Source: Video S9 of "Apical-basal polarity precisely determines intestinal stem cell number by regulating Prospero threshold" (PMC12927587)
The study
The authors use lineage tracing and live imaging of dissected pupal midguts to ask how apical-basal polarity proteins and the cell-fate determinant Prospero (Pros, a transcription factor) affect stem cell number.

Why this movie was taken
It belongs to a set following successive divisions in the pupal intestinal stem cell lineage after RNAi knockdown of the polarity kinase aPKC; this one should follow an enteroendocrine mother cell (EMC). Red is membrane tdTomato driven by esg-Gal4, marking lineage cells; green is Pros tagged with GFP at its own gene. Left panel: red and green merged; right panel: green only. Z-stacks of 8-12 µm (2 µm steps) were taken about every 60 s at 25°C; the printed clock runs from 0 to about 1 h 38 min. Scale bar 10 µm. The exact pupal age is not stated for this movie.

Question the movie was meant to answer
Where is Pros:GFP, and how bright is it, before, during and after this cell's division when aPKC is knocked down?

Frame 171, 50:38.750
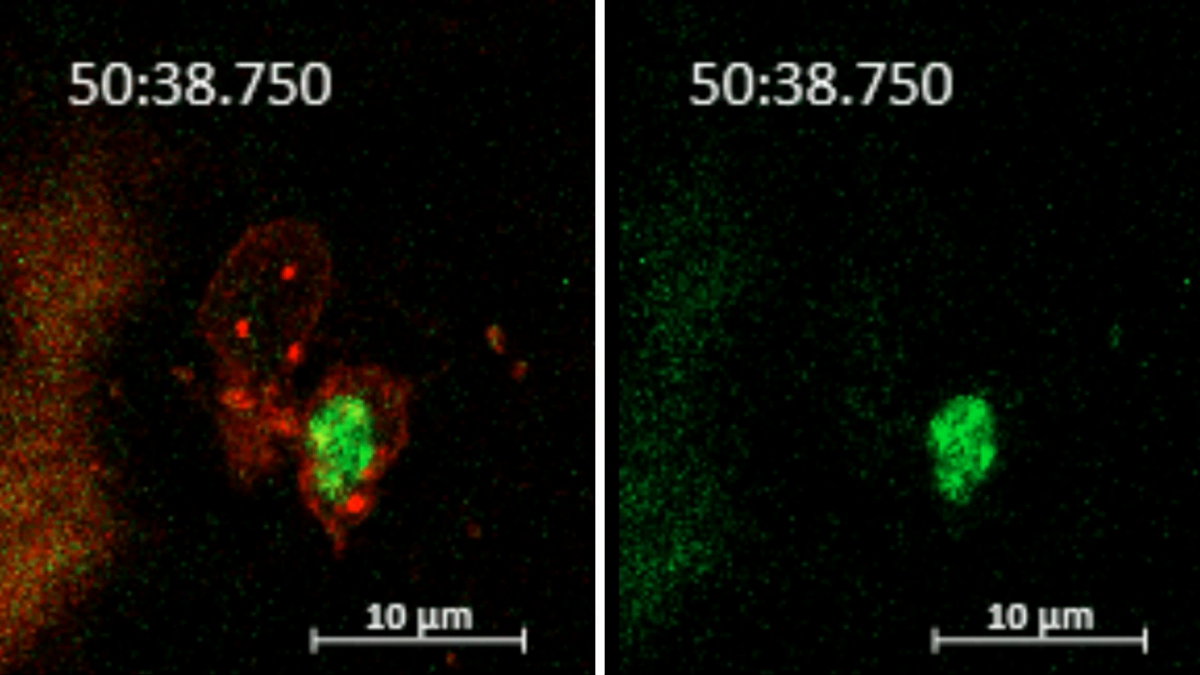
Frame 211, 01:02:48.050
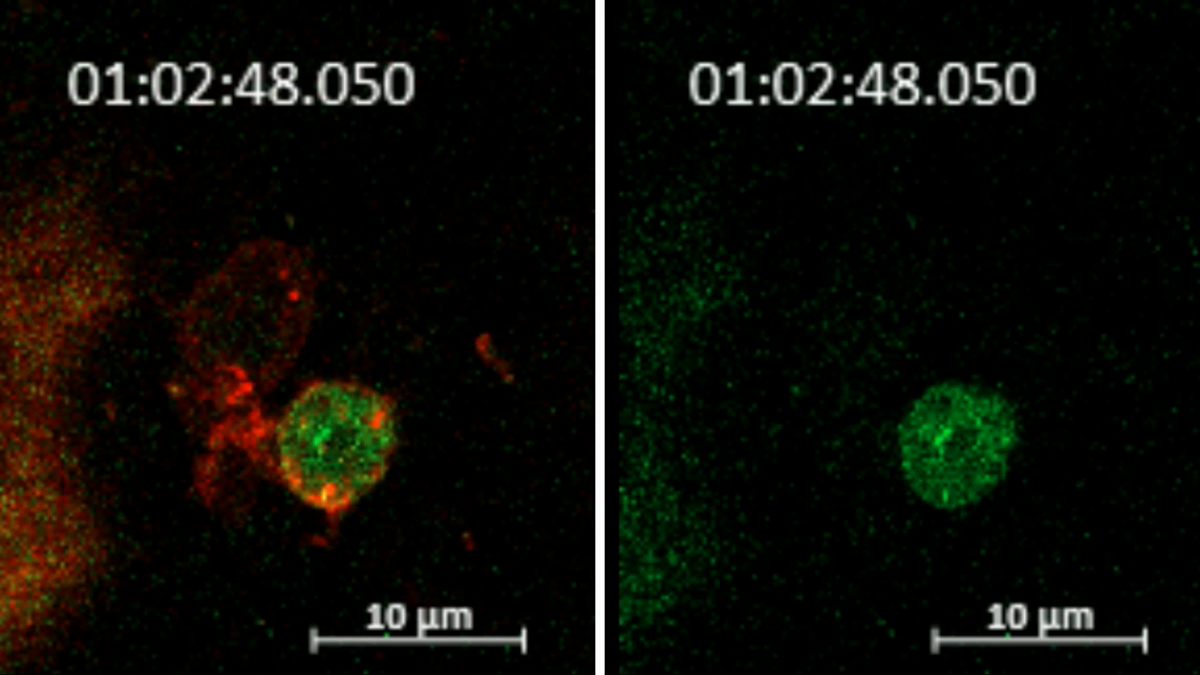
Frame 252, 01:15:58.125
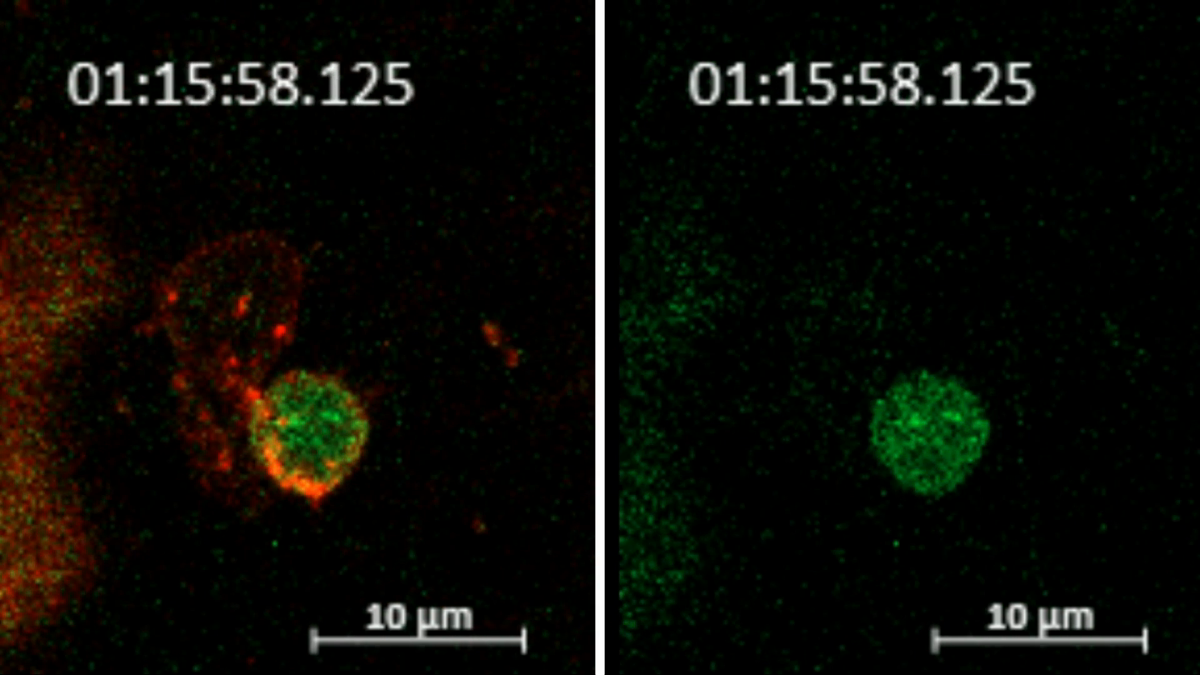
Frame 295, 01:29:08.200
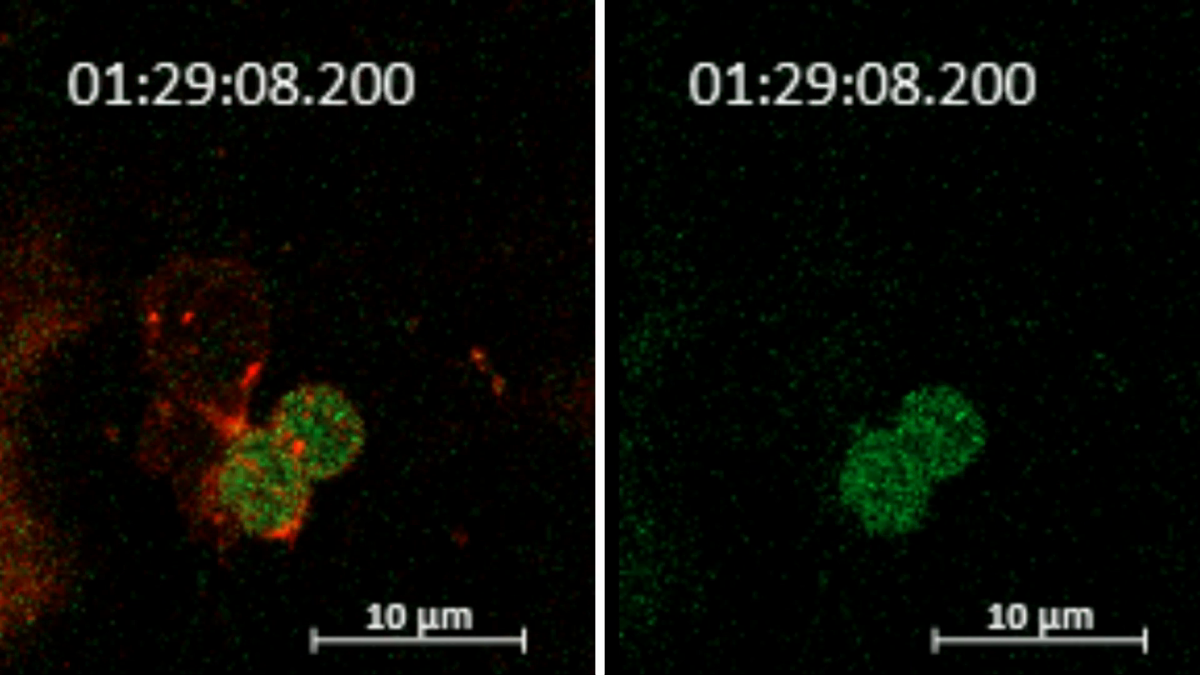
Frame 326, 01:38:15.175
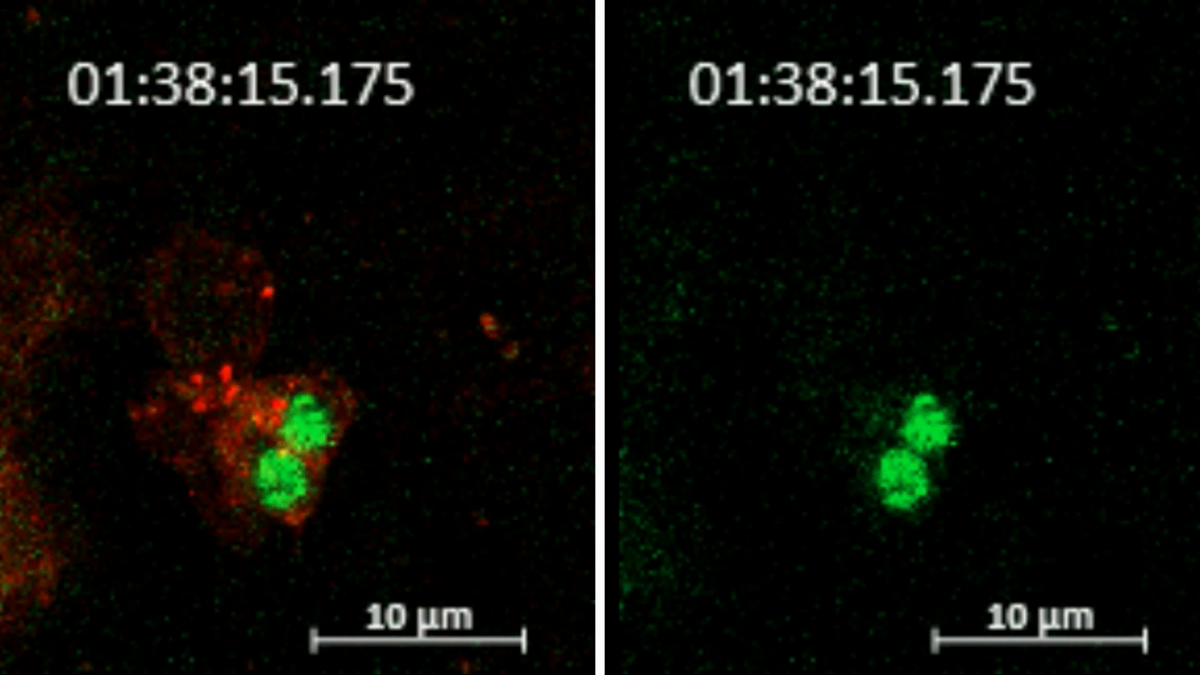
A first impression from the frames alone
One or two discrete Pros:GFP foci persist through the mitotic wait and are gone once the furrow forms. Seen: when Pros disperses at envelope breakdown, one or two compact spots stay brighter than the diffuse pool near the cell centre (clear in frames 205, 223, 242, 251, 270, 279). Earlier notes put them about 1.5-1.8 µm apart when both are clear, and none is evident at furrowing (frame 288). Known from other work: Prospero can associate with mitotic chromosomes in neural precursors. Inference: the foci could be Pros retained on a few chromosomal sites such as pericentromeric heterochromatin (bookmarking), a condensate, or less likely centrosomal material. The background does not mention them. The control EMC movie reportedly shows similar foci, so they would be a property of EMC mitosis and not of aPKC loss. Retention of a fate determinant on mitotic chromatin in the gut lineage would be worth knowing.

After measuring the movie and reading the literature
Prospero spots persist in dividing gut cells
In two of four filmed fly gut cells that give rise to hormone cells, most of the fate protein Prospero spreads out during division but one or two compact spots of it stay bright near the middle, possibly because they sit on chromosomes, which these films cannot show directly.

What cannot be tested comes first. None of these movies marks chromatin, centromeres or centrosomes, so where the spots sit is inferred.

What is seen is firm. When this enteroendocrine mother cell enters mitosis, its nuclear Prospero spreads through the cell, and the authors call such cells diffuse and plot only the total. The spread is incomplete. In 28 of 28 distinct images over about 27 minutes at least one compact green spot remains, and in 18 there are two or more, about 1 µm from the cell centre. In 0 of 5 furrowed images does the same detector find one. The spots have no red counterpart. Across the four mother-cell movies, steady central spots occur in two: this one and the control S2 (11 of 11 images). S6 has none in 13 metaphase images and S3 none that is steady, though my crop clipped that cell. One control cell is enough to argue against aPKC loss as the cause, not to set a frequency.

The spots may split with the chromosomes. Just before furrowing in this movie, extra peaks appear, two of them 2.3 µm apart and 4° from the division axis, but the weak ones touch the noise limit. In S2 the spot stretches near the division axis and is followed by spots on both sides. However, the left one lies where a partly red peripheral spot already was, so only the right side is secure. In S6 only one pole receives a spot. In S9 the pair's angle does not match a steady metaphase plate. These results count against a simple story of equal sister segregation.

The best direct hint is in the paper: one fixed aPKC-knockdown mother cell, stained with anti-Prospero, has a bright spot on its DNA (Fig 5N). That argues against a tag artefact, but it is one cell. Fig 5M shows bulk Prospero kept off the plate. I put chromosome association at about 65%, a free condensate at 20%, centrosomes at 8%. Heterochromatin is a guess, and bookmarking as a function is untested.

The nearest paper I opened, PMC9359583, describes chromatin-bound Prospero in neural precursors and cites Liu et al. 2020, whose title reports mitotic implantation of Prospero by phase separation; I could not open it. What remains new is the gut setting, in two of four filmed cells. A decisive test is Pros:GFP with Histone-RFP and an HP1a or centromere marker at fine z-steps in ten or more control mother cells, scoring whether each spot lies on DNA and divides with it.

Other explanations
1. Pros condensate not on chromatin, about 20%. For: round, variable brightness, absent in some EMCs, unequal in S6. Against: central for 27 min in S9; on DNA in Fig 5N (1 cell); elongates near the division axis in S2 (1 image).
2. Centrosome or spindle pole material, about 8%. For: one or two spots; polar in S2 and S6 anaphase. Against: at metaphase in S9 about 1 µm from the centre and mostly 1.25-1.8 µm apart; in S2 mostly one central spot.
3. Red or autofluorescent granule, about 2% for the central spots. Against: red z -0.5, antibody spot in Fig 5N. It does explain part of the peripheral S2 and S3 signal.
4. Noise or compression, under 1%. Against: 28 of 28 versus 0 of 5 images.
5. Nuclear body remnant (nucleolus, histone locus body), about 5% if not on a chromosome; on a chromosome it is a version of the main reading.
6. Consequence of aPKC loss: argued against by one control cell (S2), which shows brighter spots.

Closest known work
Nearest opened: PMC9359583 (passages read): Pros binds chromatin in embryonic MP2 and GMCs, restricted in some GMCs; it cites Liu et al. 2020 for Pros remodelling H3K9me3+ pericentromeric heterochromatin through HP1. Same: Pros, chromatin, a precursor's last division. Different: nervous system; the passages read do not describe mitotic spots in gut.
Liu et al. 2020, Dev Cell, 'Mitotic Implantation of the Transcription Factor Prospero via Phase Separation Drives Terminal Neuronal Differentiation': NOT opened, not found in my PMC searches; known here from its title and that citation. Probably the true nearest result.
PMC10701448 (passages read): companion imaging protocol, no spots in those passages.
PMC12927587: source paper, opened.
PMC8897465 (GAF) and PMC10113154 (H3K9me3 and factor retention): abstracts only.
Left as new: only the gut case, spots in 2 of 4 filmed EMCs.

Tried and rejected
Red-granule explanation for the central spots: rejected on red z. aPKC dependence: argued against by S2 (one cell). Centrosomes: disfavoured by central position. First S2 and S6 crops were captured by the scale bar, the next S2 crop cut the cell; S2 redone in a check. S3 box in a check cuts the right edge of the EMC, so its negative is weak; the uncut merged view shows only brief specks. S6 noise reaches 3.9, close to the weak peaks used for splitting in S9. Equal splitting in S2 was considered and downgraded because of the older peripheral spot. Searches for a gut report found none.

